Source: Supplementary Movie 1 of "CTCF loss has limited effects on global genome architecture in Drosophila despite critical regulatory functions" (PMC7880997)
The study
The authors genetically remove the DNA-binding protein CTCF from Drosophila and test what it does in genome folding, gene expression and the viability of the animal. To find a relevant tissue, they also remove or restore CTCF in neural stem cells, neurons or muscle only.

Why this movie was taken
It is part of the basic description of CTCF knock-out (CTCF KO) animals. These carry no functional CTCF gene of their own but received CTCF from their mothers. The flies filmed are CTCF KO adults that came out of the pupal case. Four whole flies are seen in one panel, dark against a bright background; there is no fluorescent marker, and no wild-type fly is labelled in the frames. The printed clock runs from 0 to 30.596 s over 87 frames, about 0.36 s apart if evenly spaced. The printed scale bar says 100 µm, but this looks too small for adult flies, so sizes should not be read from it.

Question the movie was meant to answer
What do adult flies without their own CTCF look like, and how, if at all, do they move their bodies and legs?

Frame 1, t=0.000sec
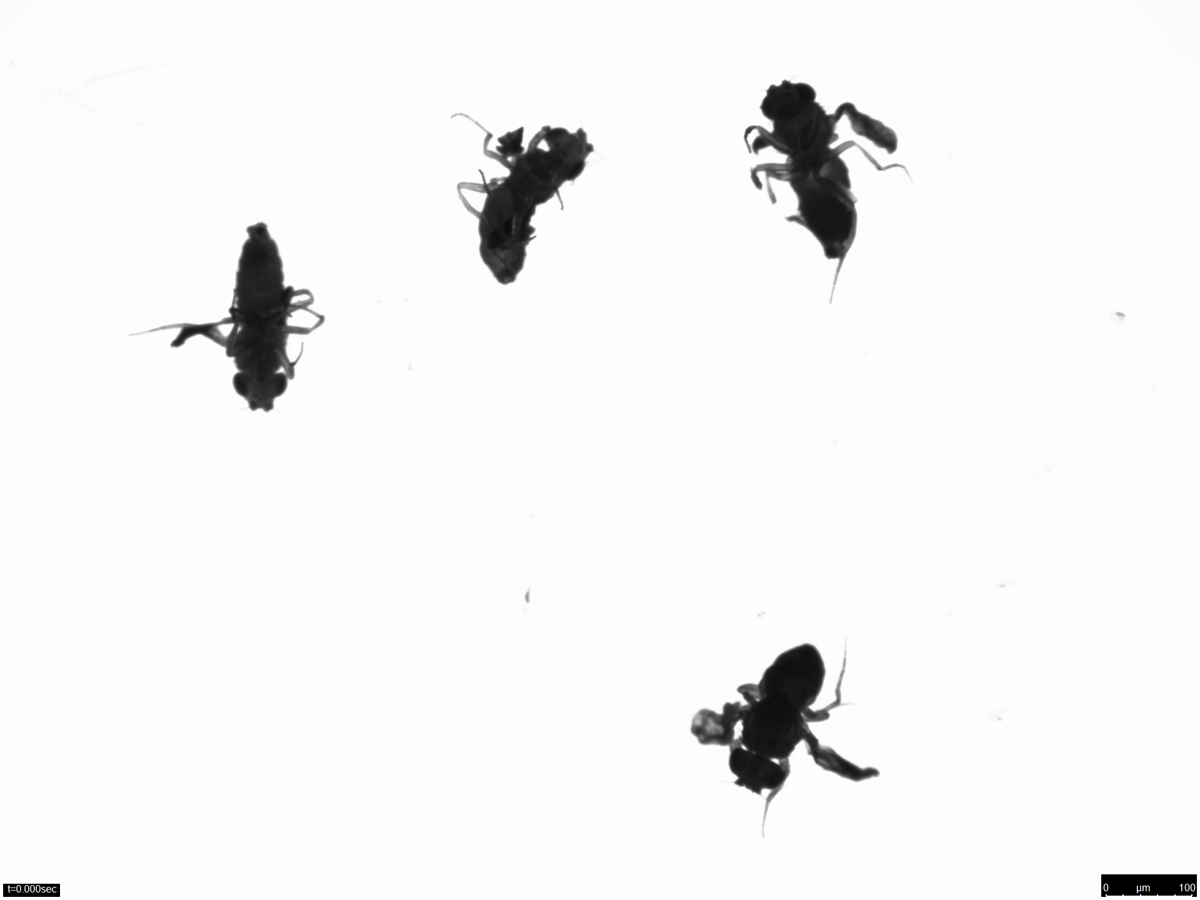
These four flies are adults that built a complete body plan without a CTCF gene of their own. Each has a head with large compound eyes, a thorax bearing jointed legs, and an abdomen. In other work, flies lacking maternal CTCF as well still complete embryonic and larval life and form adults, but cannot leave the pupal case, so the mother's supply matters most for emergence (PMC6116963).

In a normal fly, circuits in the ventral nerve cord drive leg muscles in coordinated sequences, while sensory feedback keeps the body upright or rights it after a fall. Soon after emergence, bursicon-releasing neurons and abdominal contractions that push haemolymph also expand and harden the wings. CTCF binds DNA and helps organise genome folding, so its loss could alter genes that build or run these circuits.

The three upper flies already lie on their backs: their mouthparts and leg bases face us and legs fold over the abdomen. Only the lowest fly stands back-up, showing the top of its thorax. Three of four overturned suggests poor balance or righting, though handling could have tipped them.

No fly shows flat, fully spread wings. They remain folded pads, and the lowest fly carries a translucent, balloon-like one, probably swollen with fluid. Very recent emergence could explain this, but so could failed neurohormonal signalling or weak pumping. One frame cannot separate weakness, paralysis or death.

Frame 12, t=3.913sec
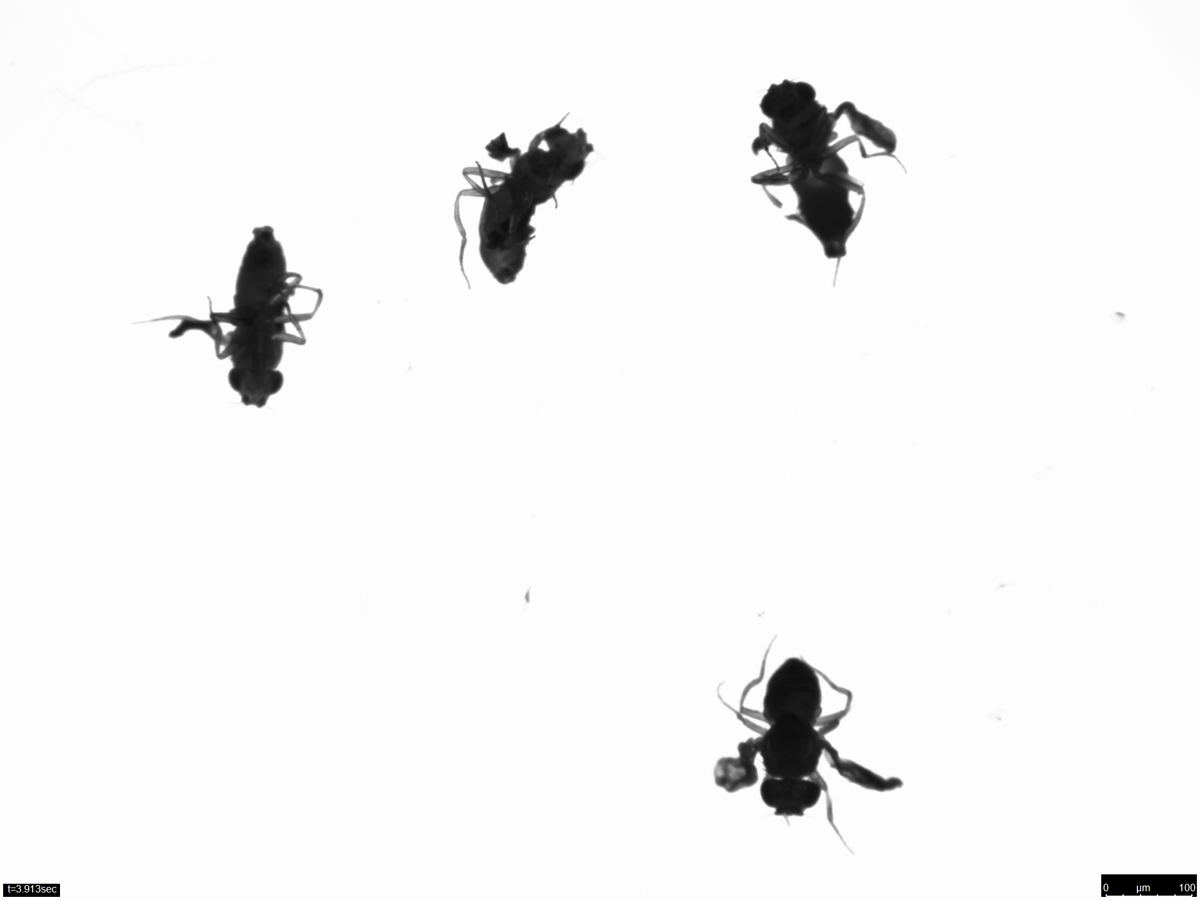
All four flies are alive and their leg motor pathways work at least in part, which rules out the death or complete paralysis left open earlier. Legs bend and extend within a second or so, so motor neurons are firing and leg muscles are contracting without the animals' own CTCF gene, though the movements produce little travel.

The lowest fly, the only one on its feet, does best: its legs reposition beside the abdomen while its body pivots, mostly within about a second, and shifts headward and sideways by about a fifth of a body length. Its balloon-like wing slides along with it.

The other three, on their backs, sweep their legs in the air or along the body and neither travel nor roll over. One of them swings a leg back along its abdomen. The leftmost fly curls the end of its abdomen for about a second and straightens it.

In these three the immediate failure is therefore righting, which depends on ventral nerve cord circuits, sensory feedback and muscle; stepping cannot be judged until legs touch the ground. Poor grip or lingering anaesthesia could look similar. The wings stay unexpanded, but four seconds is too short to judge expansion.

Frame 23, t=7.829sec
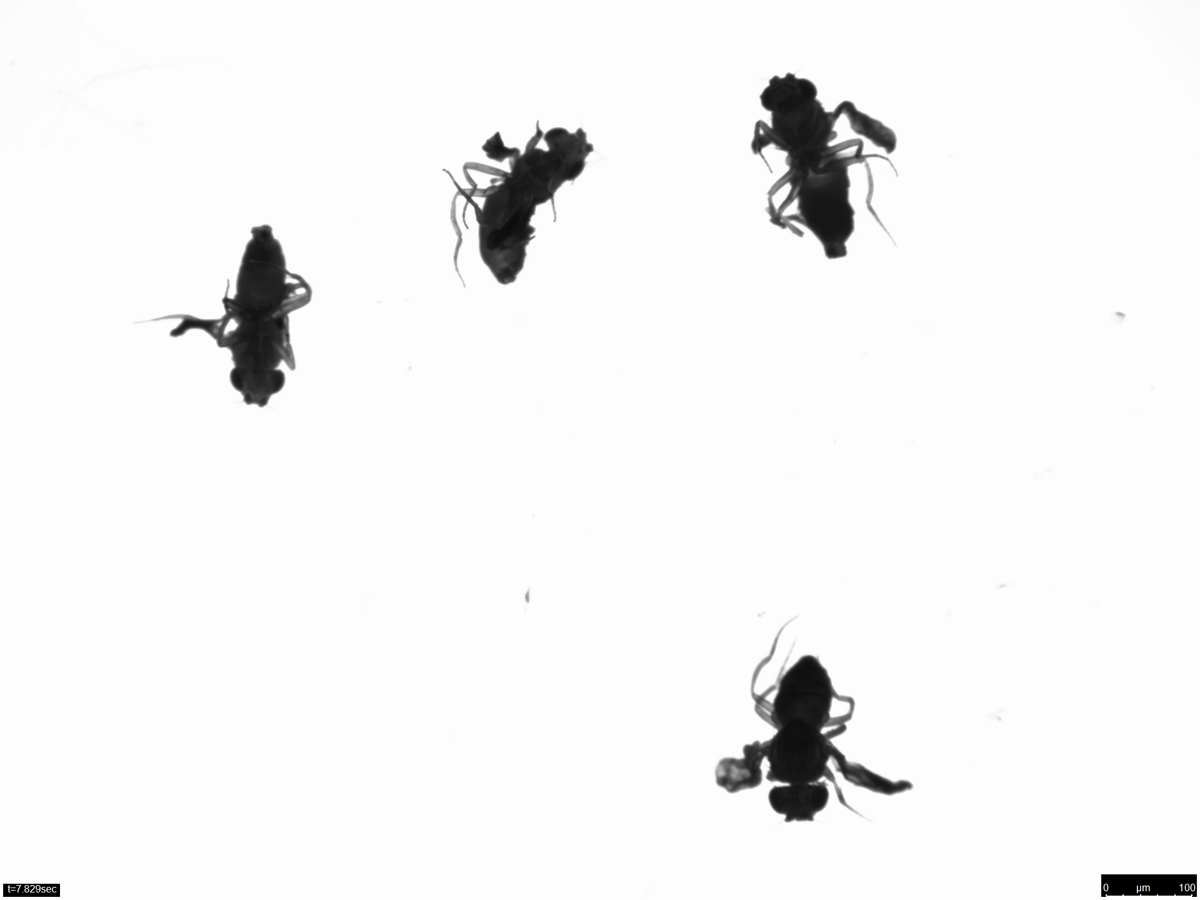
The flies keep producing strong, repeated movements that fail to become steps. The lowest fly swings its abdomen sideways and lurches headward by roughly a tenth of a body length, then slips back within about a second. Its balloon-like wing stays in place while the thorax shifts beside it, so the wing probably clings lightly to the surface. A firm tether is unlikely, because that wing slid with the body during the larger shift a few seconds ago; drag from it still adds a mechanical hindrance to a neural one.

The overturned leftmost fly repeatedly reaches a foreleg headward and draws it back; its abdomen bends and curls for about a second as the head pushes forward, then both return. Abdominal motor neurons and muscles are therefore also active, perhaps in a righting effort that does not turn it. In the other two overturned flies, legs sweep out and fold while their bodies stay put.

Continued vigour makes simple paralysis less likely. For the lowest fly it favours poor coordination, weak grip or drag; for the others, failed righting. The lowest fly's earlier advance now looks like one shift rather than the start of walking.

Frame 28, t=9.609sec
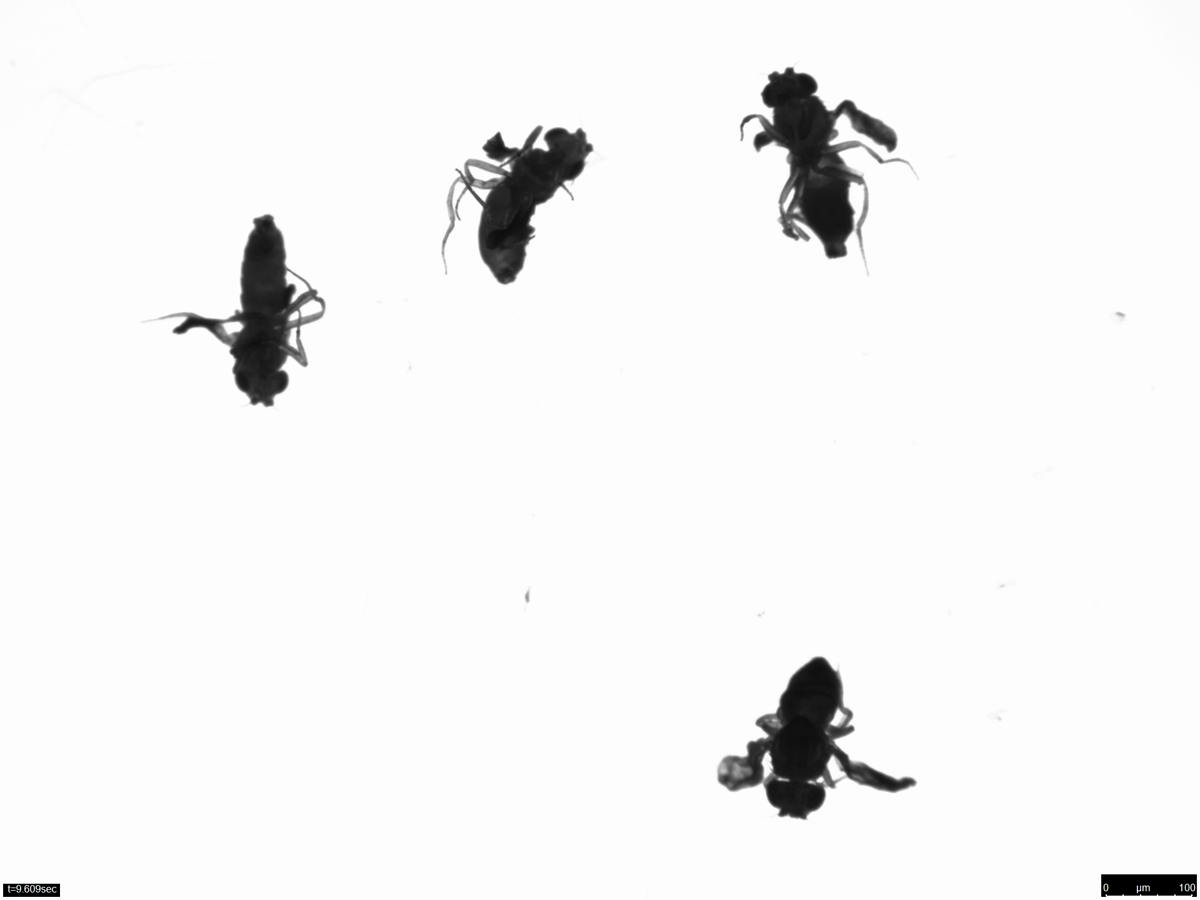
The lowest fly can flex its legs in a controlled way, but the pull does not move the body. Over about a second, a leg trailing past its abdomen bends and draws in under the body, the foreleg on the other side sweeps out and folds back, and a leg briefly flicks past the head. The abdomen tilts only slightly and both wings hold position, so this interval says nothing new about whether the swollen wing drags. Legs that bend this far without dragging the body are probably slipping, unloaded or too weak to push.

The upper flies' legs reach and fold independently: one extends a foreleg past its head and withdraws it, while another draws a hind leg toward its abdomen. Legs still cross in front of the trunk in the rightmost upper fly, and leg bases still face us in all three, so none has turned over in more than nine seconds. Failed righting explains their lack of travel better than failed stepping. The leftmost fly's abdomen also lengthens slightly, through muscular extension or a change in tilt.

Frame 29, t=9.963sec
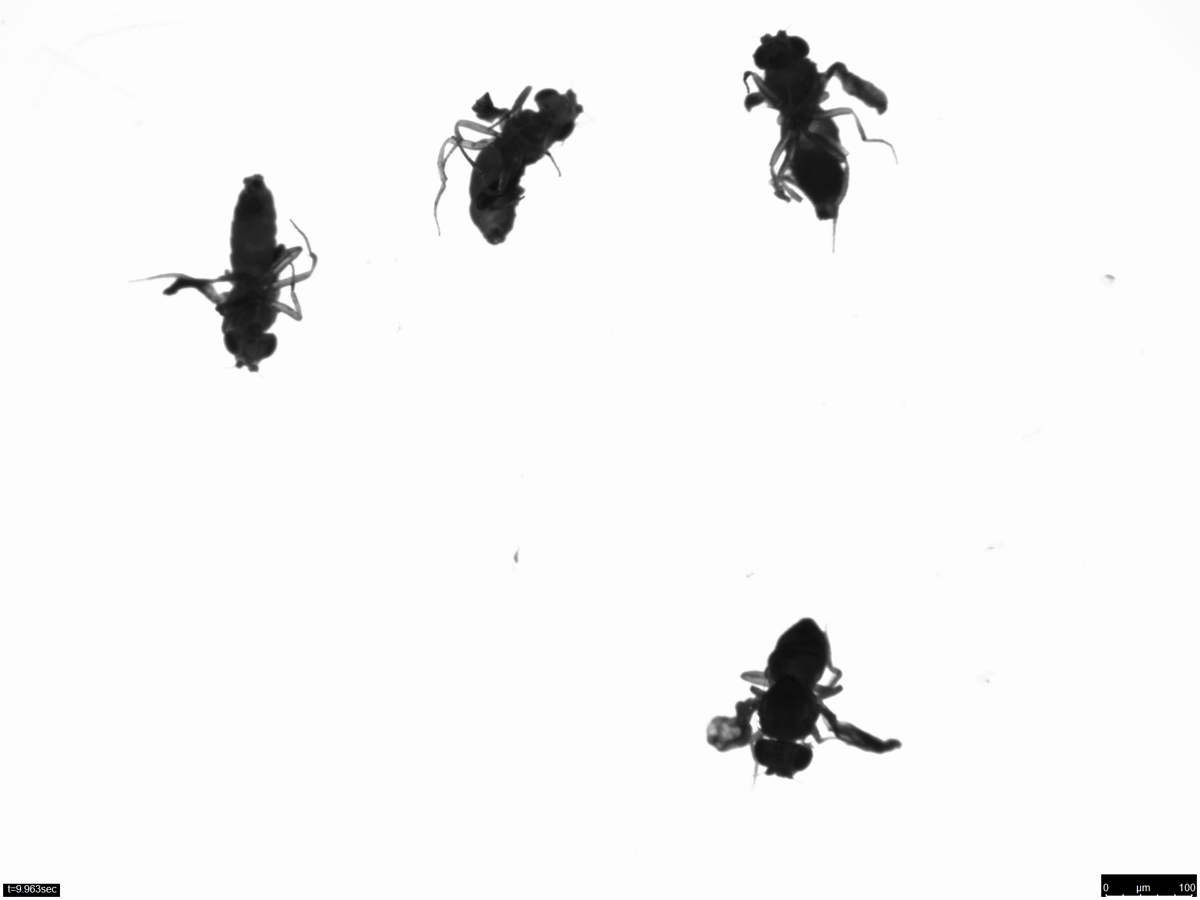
The flies still move single legs without turning those movements into travel. All four bodies shift together by the same amount as the background specks, so the dish or camera moved and no fly walked.

Within about a third of a second, the rightmost upper fly swings a hind leg from beside its abdomen to the midline, so that only the tip now protrudes past the abdomen's end. The leftmost fly swings the outer part of a leg away from its abdomen and straightens it, while its other legs largely hold their pose. The lowest fly reaches a slender leg tip past its head and pushes another leg outward, with no gain in position.

Motor neurons can therefore drive fast, separate movements of individual legs. What is missing is several legs bearing load in sequence, probably through poor interleg coordination, or because legs on overturned flies find nothing to push against. The hind-leg swing could also be a fragment of abdominal grooming, but one sweep cannot show that.

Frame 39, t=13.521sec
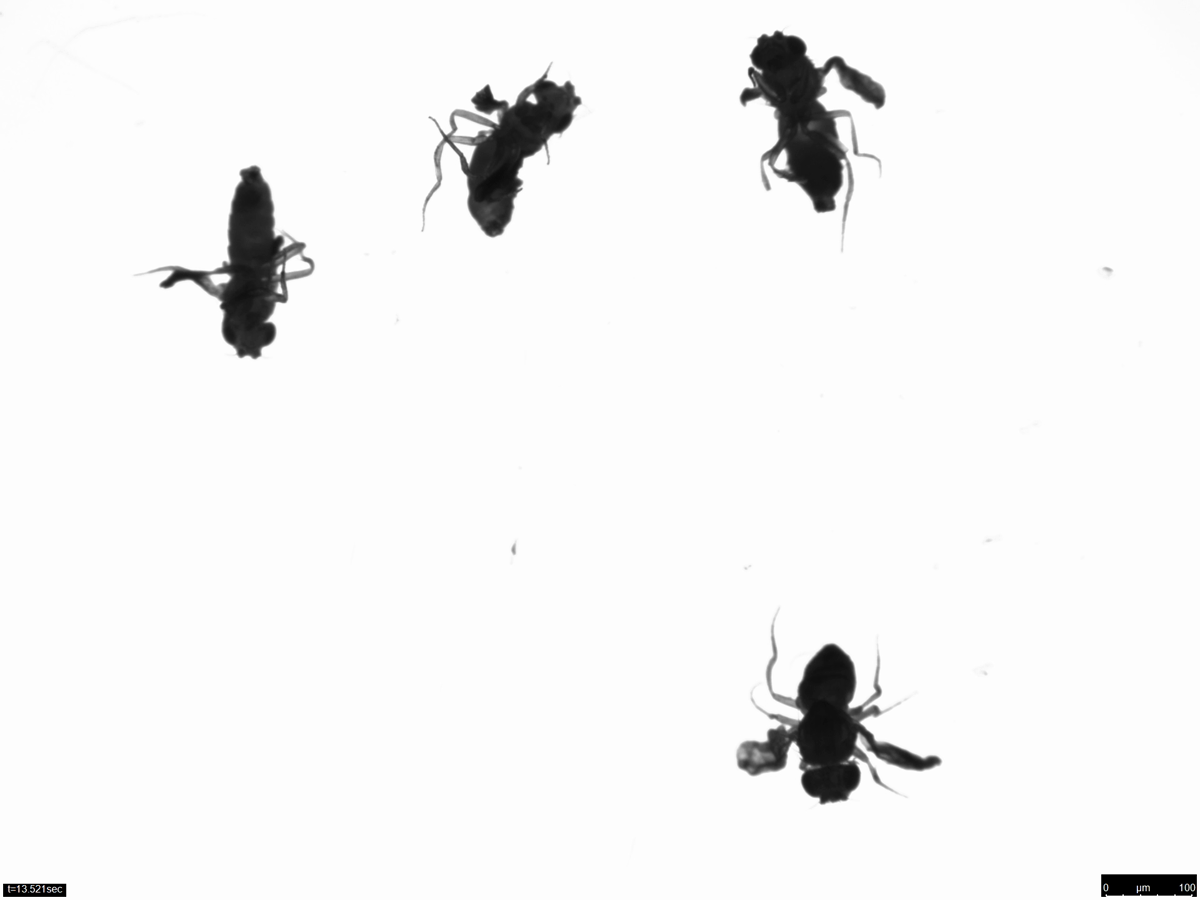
The lowest fly moves its body again, and this time its legs appear to push. Both hind legs sweep out behind the abdomen within the first second and stay extended while the body barely moves. Then, mostly in the last 1.1 seconds, it lurches headward, pivots and shifts sideways, covering almost a third of a body length and ending with its legs spread widely on both sides. As the body jumps sideways, the hind foot on the swollen-wing side stays almost where it was, as a planted foot would. So some leg force probably reaches the ground without the animal's own CTCF gene. One shift after a long pause is still no stepping rhythm.

The balloon-like wing stays behind during the first headward lurch, then slides with the thorax, so it sticks lightly or drags but does not hold the fly.

The overturned flies sweep legs beside head or abdomen but gain no ground. The leftmost curls its abdomen for under a second, then straightens it, so its trunk muscles work without righting or moving it. The difference among flies therefore reflects posture at least as much as severity of the defect.

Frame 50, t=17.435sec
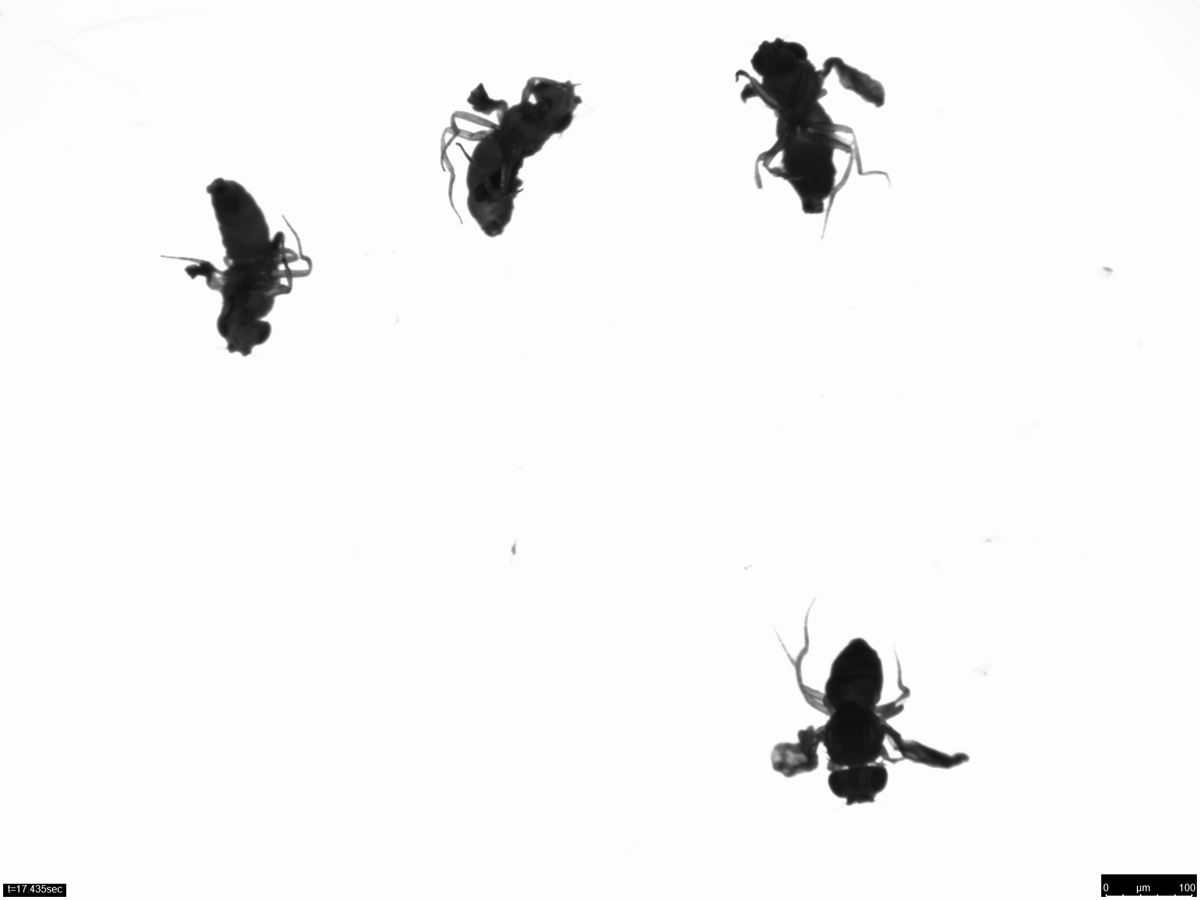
The lowest fly pushes its body sideways over planted feet, the nearest thing to a step so far. In the first 1.4 seconds it slides away from its balloon-like wing by roughly a sixth of a body length. The hind foot on the wing side stays put throughout, and the middle foot on that side reaches out and then holds its place, while the body moves away from them; the opposite hind foot is carried along. This is what load-bearing stance feet do, so it supports leg pushing on one side. After the slide, the planted hind foot shifts to catch up and the middle foot lifts and sweeps back to the hind leg. No repeating sequence follows: the fly only lurches headward briefly and slips back. The swollen wing lags and then slides along, which fits drag rather than a firm tether.

The overturned leftmost fly shortens or curls its abdomen, extends it, then bends it sideways. Its wing pad swings in against the thorax and the head ends tilted, probably a partial roll that fails to right it. The other two only reposition legs, one arching a foreleg across its head.

Legs can therefore bear load, at least in this fly; what fails is linking such pushes across legs into a rhythm.

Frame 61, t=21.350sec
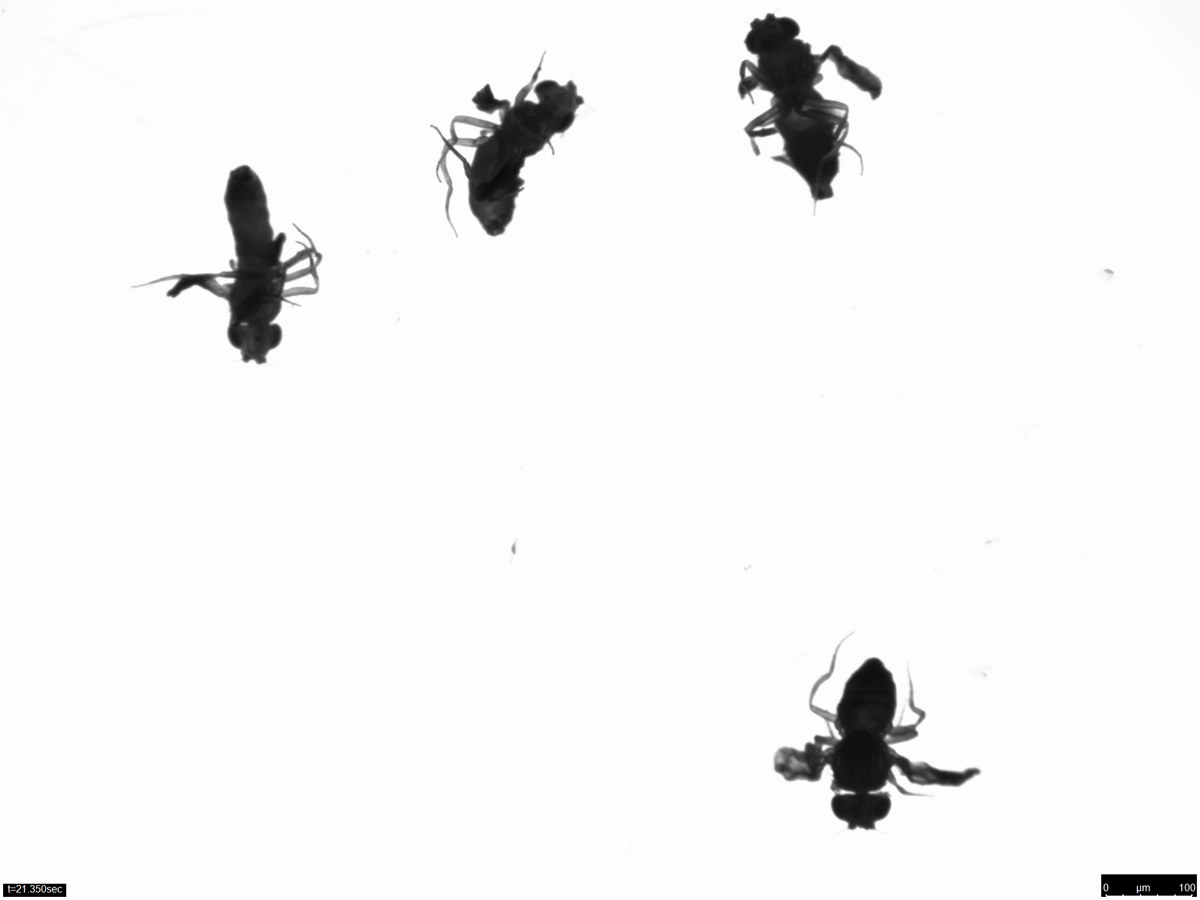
The flies produce short bursts of whole-body effort between pauses, still without a stepping rhythm. For about two seconds the lowest fly only turns its abdomen slightly. Then, within roughly 0.7 seconds, it lurches headward by about a sixth of a body length, and over the next second slips back by nearly half of that. A foreleg reaches out beside the head, while the trailing hind foot curls in and is carried along with the body, so unlike in the earlier sideways slide it does not act as a planted foot. The balloon-like wing stays almost still during the lurch, so its adhesion or drag probably helps pull the fly back.

The rightmost upper fly also shifts headward, by just under a tenth of a body length, while its legs fold across its abdomen. An overturned fly can therefore displace itself, probably by trunk wriggling.

The leftmost fly swings its wing pad outward, then straightens and lengthens its trunk as its head becomes level, so the earlier partial roll was undone rather than completed. The remaining fly mostly extends a foreleg past its head. Motor drive persists, but neither sustained coordination nor righting appears.

